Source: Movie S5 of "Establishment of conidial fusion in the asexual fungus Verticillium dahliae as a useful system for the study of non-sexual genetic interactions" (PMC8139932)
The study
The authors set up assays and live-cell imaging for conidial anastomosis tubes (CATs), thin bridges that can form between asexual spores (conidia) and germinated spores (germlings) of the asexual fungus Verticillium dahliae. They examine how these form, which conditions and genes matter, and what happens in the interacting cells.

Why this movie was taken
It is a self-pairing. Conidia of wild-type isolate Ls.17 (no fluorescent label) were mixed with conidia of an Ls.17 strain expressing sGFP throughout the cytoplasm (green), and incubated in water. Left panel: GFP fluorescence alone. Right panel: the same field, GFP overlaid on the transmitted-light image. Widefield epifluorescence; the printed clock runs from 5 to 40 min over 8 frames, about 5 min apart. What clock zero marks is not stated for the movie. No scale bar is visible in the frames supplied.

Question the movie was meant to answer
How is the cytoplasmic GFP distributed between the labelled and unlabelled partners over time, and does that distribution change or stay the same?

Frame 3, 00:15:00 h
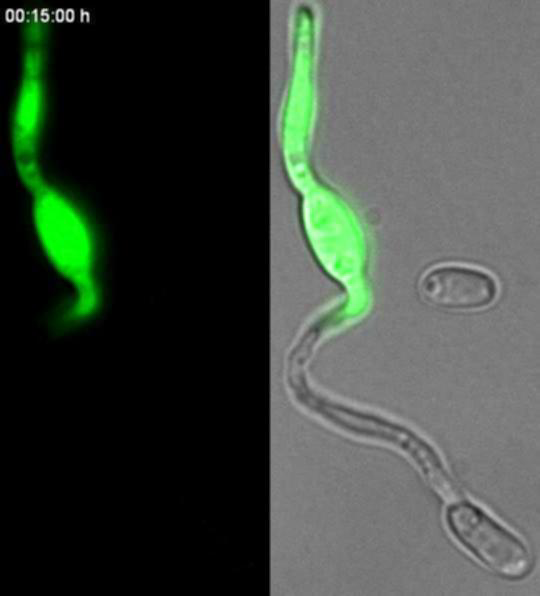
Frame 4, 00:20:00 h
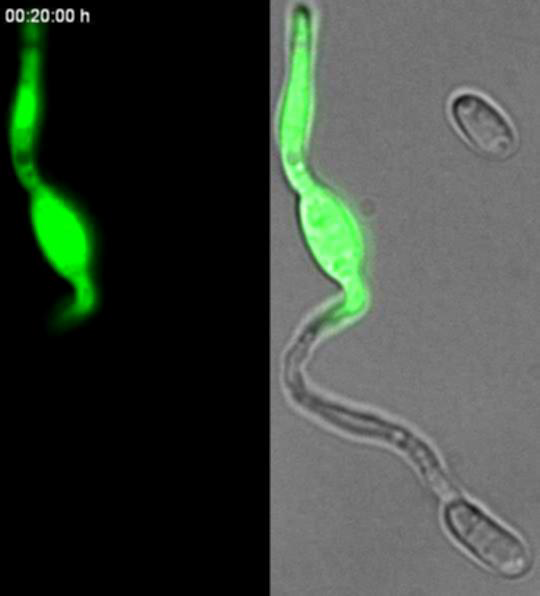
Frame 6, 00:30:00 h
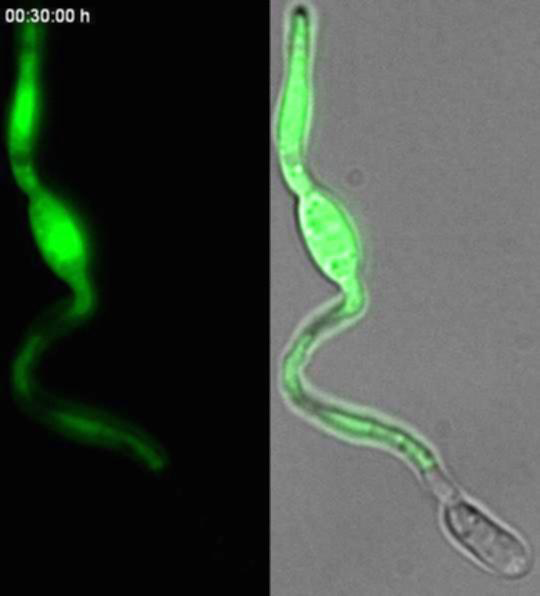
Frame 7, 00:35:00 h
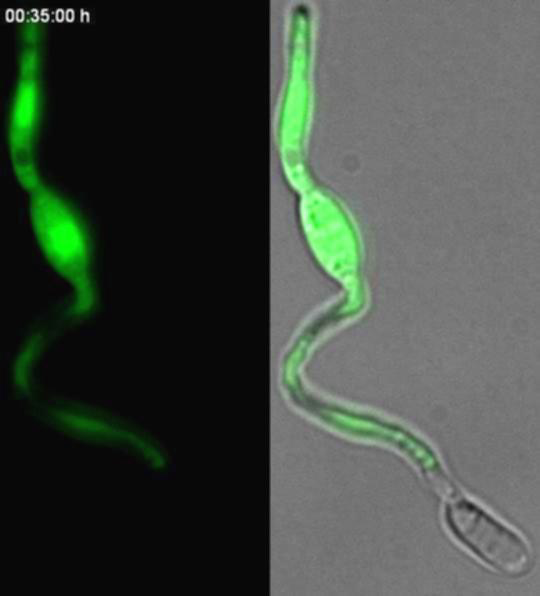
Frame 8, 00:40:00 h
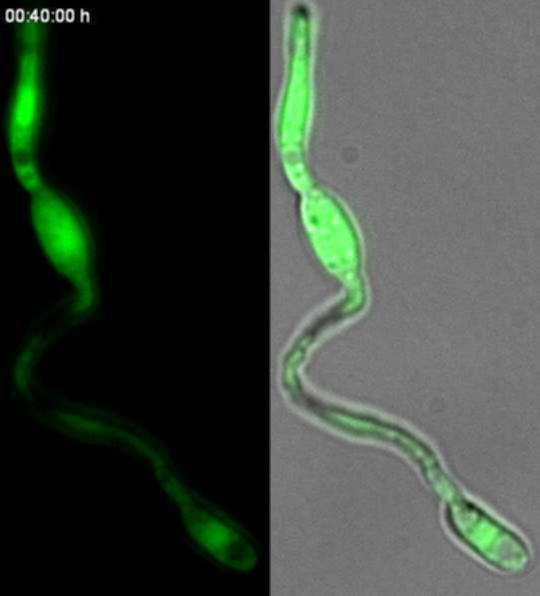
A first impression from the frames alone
The donor's long tube keeps its sGFP while the conidium and short tube are drained. Seen: after mixing starts, the donor's conidium dims stepwise and the short tube loses much of its signal, but the swollen part of the long tube stays bright and ends up at least as bright as the thicker conidium. Uniform bleaching or a display change should affect all parts. Inference: a closed septum at the base of the long tube, or a severe constriction there, keeps it out of the exchange. The donor would then contribute only part of its cytoplasm. Early saturation of the conidium and possible clipping in the tube limit the quantification.

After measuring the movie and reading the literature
A fusing fungal spore shares only one compartment
In the one fusion filmed, a green-labelled fungal spore and its fusion tube lost more than half their green protein to an unlabelled partner, while the spore's other tube kept most of its own for at least 10 minutes, probably (not yet shown) because a closed cross-wall lies between them.

The cause of this result is untested: there is no septum stain or photobleaching, and it is one donor cell of one. What is seen is a barrier.

When two Verticillium germlings fuse, the labelled one is expected to pour green cytoplasm into the partner until the two are alike. Here only part of the donor does so. The donor is a conidium with a short tube that fuses with the partner and a long germ tube on the opposite side.

Between 25 and 30 min GFP enters the partner. By 40 min the short tube is at 0.41 of its level in frames 3-4 and the neighbouring end of the conidium at 0.49, while the long tube beside the neck is at 0.94. The ratio of long-tube base to short tube is 0.69-0.77 before fusion and 1.33, 1.30 and 1.76 after. The swelling of the long tube is clipped throughout, but the dimmer segments on both sides of it are not, and they behave alike. The order survives changes of display gamma. Bleaching, rescaling and saturation are therefore poor explanations. Retention may be incomplete: against all pre-fusion frames the tube is at 0.83-0.90.

The boundary lies where the long tube meets the conidium. Free GFP should even out over such distances in seconds (established knowledge), so a step lasting 10 min means exchange is nearly blocked. I put a septum with a closed pore at about 75%. Against it, no septal plate is visible in transmitted light, and a constriction or clog remains possible. For it, a septum on the partner's side, labelled by the authors, holds GFP to background for two frames and then lets it through; and three germlings in movies S2 and S3 carry nuclear label in both conidium and germ tube, in a fungus described as almost always having one nucleus per compartment.

The paper reports temporary restriction at septa in CATs and in recipient young hyphae. I found no mention of a donor compartment left out. Fig. 4a shows this very cell, so bright that the difference disappears. Closed septa in intact hyphae are known, and the same group reports that death after incompatible fusion is generally confined to fused compartments. What is left as new is one donor-side case of a known kind.

Repetition is untested, since none of the four other movies opened has cytoplasmic GFP. Whether the pore was already shut or closed on fusion cannot be told. Unsaturated imaging of the authors' other cytoplasmic-GFP fusions, with septum staining and photobleaching of the conidium before and after fusion, would settle both.

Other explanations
1. Severe constriction or organelle clog without a septum, about 13%. For: narrow neck, dark bodies at the tube base, no visible septal plate. Against: free GFP should cross a micrometre-wide neck in seconds to tens of seconds (established knowledge), while the step lasts at least 10 min; the conidium's other neck passes GFP. The vacuole-like band at y 153-163 is not the barrier, as the tube on its conidium side is also retained. Not excluded.
2. Immobile GFP in the long tube (bound, nuclear or vacuolar), about 5%. Against: thin and thick tube parts hold alike, and the boundary is at the neck. Needs photobleaching; untested.
3. Bleaching, focus or display scaling, about 3%. Would act on all parts; the tube/short-tube ratio jumps 1.8-fold in one interval and the order survives gamma changes.
4. Clipping hides a fall in the tube, about 2%. True of the swelling only.
5. New GFP made in the tube replaces loss, about 2%. Would have to match the loss closely.
A septum with a slightly leaky pore is counted in the best reading.

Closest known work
Nearest: PMC8139932 (source, opened): same movie, septal restriction of GFP flow in CAT or recipient. Left as new: the same kind of restriction on the donor side, in 1 cell.
PMC8385987 (opened, passages): same group, 908 fusions; death after fusion generally restricted to the fused compartments without affecting adjacent cells; mixing always seen in compatible pairs. Same compartment logic; no measurement of the donor's other compartment in the passages read.
PMC7762394 (opened, passages): V. dahliae Hex1 at septa; in wild-type germlings sometimes only one compartment takes up dye under osmotic stress. Compartment sealing, not fusion.
PMC5937734 (opened, passages): F. oxysporum cytoplasmic GFP x wild type, immediate flow and mixing; no donor retention in passages read.
PMC5519613 (opened, passages): Aspergillus, about 50% of most apical septa plugged by Woronin bodies. PMC2695808 (opened, passages): S. commune septa open or close with environment. A closed septum in an intact hypha is therefore not surprising.
PMC3271119 (opened, passages): Colletotrichum CATs, nuclear labels; death of fused compartments and signal loss in adjacent ones.
PMC5656841 (opened, passages): Woronin bodies plug pores in unwounded Z. tritici when ATP falls; relevance to cells in water is inference.

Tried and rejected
Recovering unclipped GFP from the overlay panel: also saturated. Locating a septal plate in transmitted light: not resolved; this goes against, or at least does not help, the septum reading. Row sums of the conidium used only as lower bounds because of clipping and glow. Looking for a step at the neck before fusion: not possible, conidium clipped. Total GFP balance not pushed further, as clipping and compression make absolute amounts unsafe. Core sizes as evidence for a nucleus in the long-tube swelling: dropped, the core is clipped. Diffuse histone signal confined to one conidium in S6/S7 as a second example: rejected, it may be a vacuole or degraded nucleus rather than cytoplasmic GFP.

